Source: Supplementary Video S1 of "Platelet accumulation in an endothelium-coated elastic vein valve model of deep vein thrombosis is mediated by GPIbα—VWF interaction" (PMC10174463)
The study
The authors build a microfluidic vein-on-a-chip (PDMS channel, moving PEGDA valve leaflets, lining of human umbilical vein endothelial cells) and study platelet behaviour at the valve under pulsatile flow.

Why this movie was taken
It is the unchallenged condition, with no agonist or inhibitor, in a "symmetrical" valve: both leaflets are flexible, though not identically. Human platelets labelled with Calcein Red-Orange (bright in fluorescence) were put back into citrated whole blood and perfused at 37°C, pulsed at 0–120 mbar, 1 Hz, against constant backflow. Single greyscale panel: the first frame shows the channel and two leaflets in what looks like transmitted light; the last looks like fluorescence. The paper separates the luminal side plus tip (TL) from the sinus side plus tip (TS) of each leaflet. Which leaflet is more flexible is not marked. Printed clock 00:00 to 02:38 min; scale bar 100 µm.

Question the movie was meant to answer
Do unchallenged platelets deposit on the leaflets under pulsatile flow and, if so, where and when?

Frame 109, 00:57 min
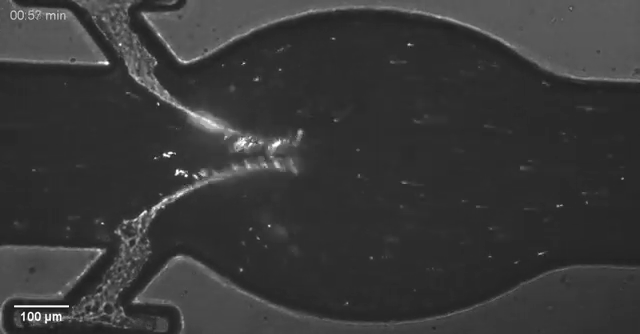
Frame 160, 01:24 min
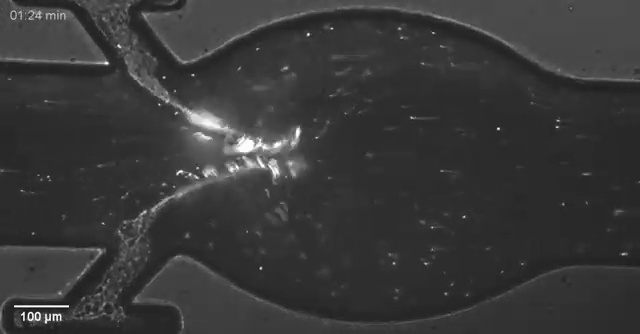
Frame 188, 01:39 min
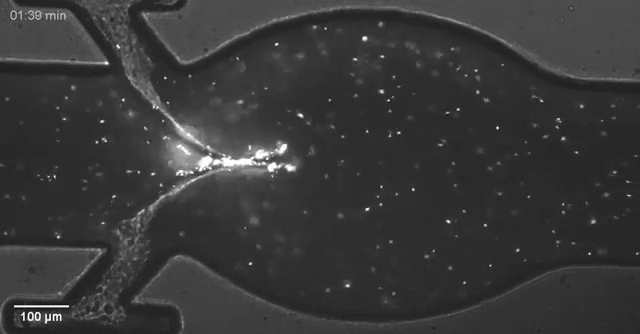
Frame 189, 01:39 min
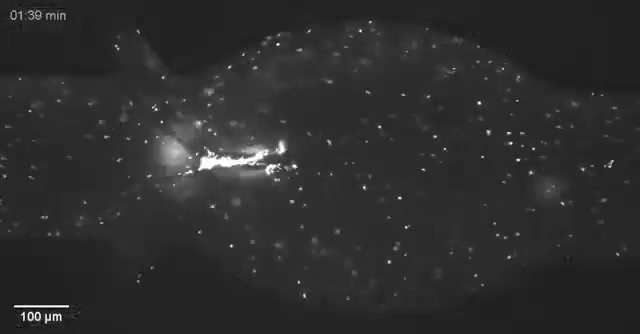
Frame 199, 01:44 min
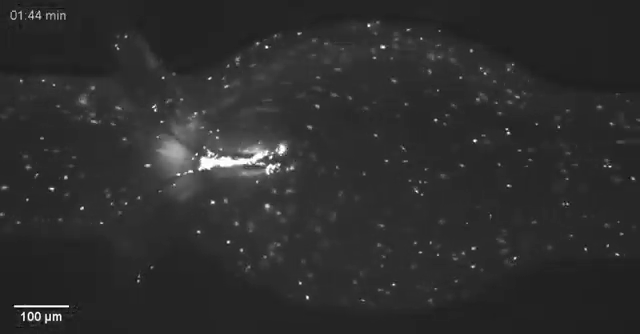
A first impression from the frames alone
Unstimulated platelets build up where the leaflets meet, not in the sluggish pockets, and most on the leaflet that swings further. Frames: labelled deposits ride with the luminal contact zone and tips through every stroke, more densely on the upper leaflet, while platelets linger in both pockets without forming a comparable mass. Established: stasis-based accounts place early venous thrombus in the valve pocket, and endothelium should restrain unstimulated platelets. Inference: repeated contact, high gap shear or local loss of endothelium selects the site. This is one valve in one focal plane.

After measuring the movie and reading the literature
Platelets gather where moving valve leaflets meet
In two films of a chip copy of a vein valve, resting platelets stuck mainly on the leaflets rather than in the slow pockets behind them, and near the tips most on the leaflet that moved further, which is the result the paper itself reports.

The first reader's observation is real, and it is the headline of the source paper. Its proposed causes are mostly untested: no movie separates swing, shear and contact, and none shows endothelium at the tips.

Seen in this movie (one valve): labelled platelets gather on the facing sides and tips of both leaflets and ride with them through more than twenty strokes. The upper leaflet swings 53-72 µm, the lower 25-32 µm. The upper carries more deposit in 18 of 18 sampled open-phase frames: 1.4-2.2 times more before frame 190 and 2.3-7.9 times more after. The order does not depend on threshold or on transmitted light. Stationary signal in the pockets is at most about 310 µm2, against 555-4139 µm2 on the leaflets.

Against this reading: my pixel split of the two faces failed and gave the lower leaflet as much signal on the sinus side as on the luminal side, so an empty sinus face is not shown by me. The ratio falls during frames 70-182. It later rises mostly because the lower leaflet's contact-zone deposit vanishes across a splice at frame 238 (423-449 to 0-6 µm2). The film is spliced and changes setting at 53, 147, 189 and 238, and the printed clock does not fit 1 Hz.

In the other unchallenged movie, V2, the flexible leaflet's distal part carries more than the rigid one's in 232 of 232 frames (median 3080 vs 55 µm2) and the pockets are nearly clean. But the rigid leaflet's root holds a median 3849 µm2, and with roots included the flexible side leads in only 176 of 232. The mobility rule therefore holds near the tips, in two valves, not everywhere.

With OS-1, which blocks GPIb-alpha binding to VWF, the leaflets still meet but no mass forms (Fig 4). Contact alone is not sufficient. Eptifibatide does not prevent deposition, and passage does not activate platelets (Fig S2). Histamine gives a sinus-side mass, so pockets can be populated. VWF-GPIb-alpha adhesion on the sheared, moving face is the best account; that shear picks the site is inferred.

The paper states the finding for this very movie (AUC 4,126 vs 1,994, p<0.02; none on the sinus side). The earlier endothelium-free device differed: nothing on flexible valves, pockets in asymmetrical ones. Confirmed, not new.

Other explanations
1. Repeated contact selects the site (about 20% as main cause). For: deposits coincide with the contact zone. Against: leaflets meet in V6 without accumulation, so contact alone is not sufficient; in V2 only one of two apposed distal faces is loaded. Contact together with VWF is not excluded. The needed test, leaflets too short to touch, does not exist here.
2. Local endothelial loss exposing gelatin-coated PEGDA (about 10-15%). Untested in any movie. Against: the paper reports no visible denudation, but Fig 1 shows no blood and does not resolve the tips.
3. Imaging artefact (under 5% for the site; about 15% for the claim that the sinus faces are truly empty). Deposits ride with the leaflets through more than 20 strokes and the ranking survives thresholds and modality, but my face split failed and the blurred mid-leaflet patches cannot be assigned to a face.
4. Unequal loss rather than unequal capture: partly true. Upper exceeds lower from the first in-focus frames, but the largest gap follows loss from the lower leaflet at the frame 238 splice.
5. Platelets do not reach the pockets: rejected. They are seen there, and histamine gives a sinus-side mass (V8) in the same design.

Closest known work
Nearest: PMC10174463 (the source, opened): same movie, same site, same ranking, n = 3 with statistics. Nothing of the finding is left as new; what I add is only the swing in µm and the splice-associated loss from the lower leaflet.
PMC7497694 (opened in passages; earlier endothelium-free device, the source's ref 29): same PEGDA leaflets and pulsed blood, tips the site in stiff symmetrical valves; differs in no platelet accumulation on flexible symmetrical valves and slow pocket accumulation in asymmetrical ones.
PMC11797557 (opened in passages): VWF-platelet tangles under oscillating flow in endothelialized channels; same adhesion axis, no moving leaflets in the passages read.

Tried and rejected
Automatic luminal/sinus pixel split: failed, and on the lower leaflet it even came out against the claim; replaced by leaflet bands against pockets with an open-phase median. Whole-leaflet swing by brightest pixel had outliers and was redone over seven cycles. Swing of the rigid V2 leaflet by ridge: unusable, because glow from the flexible leaflet enters the window (15-32 µm apparent spread). Rates from the printed clock rejected (splices, 5 s cycle). Contact alone rejected as sufficient by V6. Pocket starvation rejected by V8.

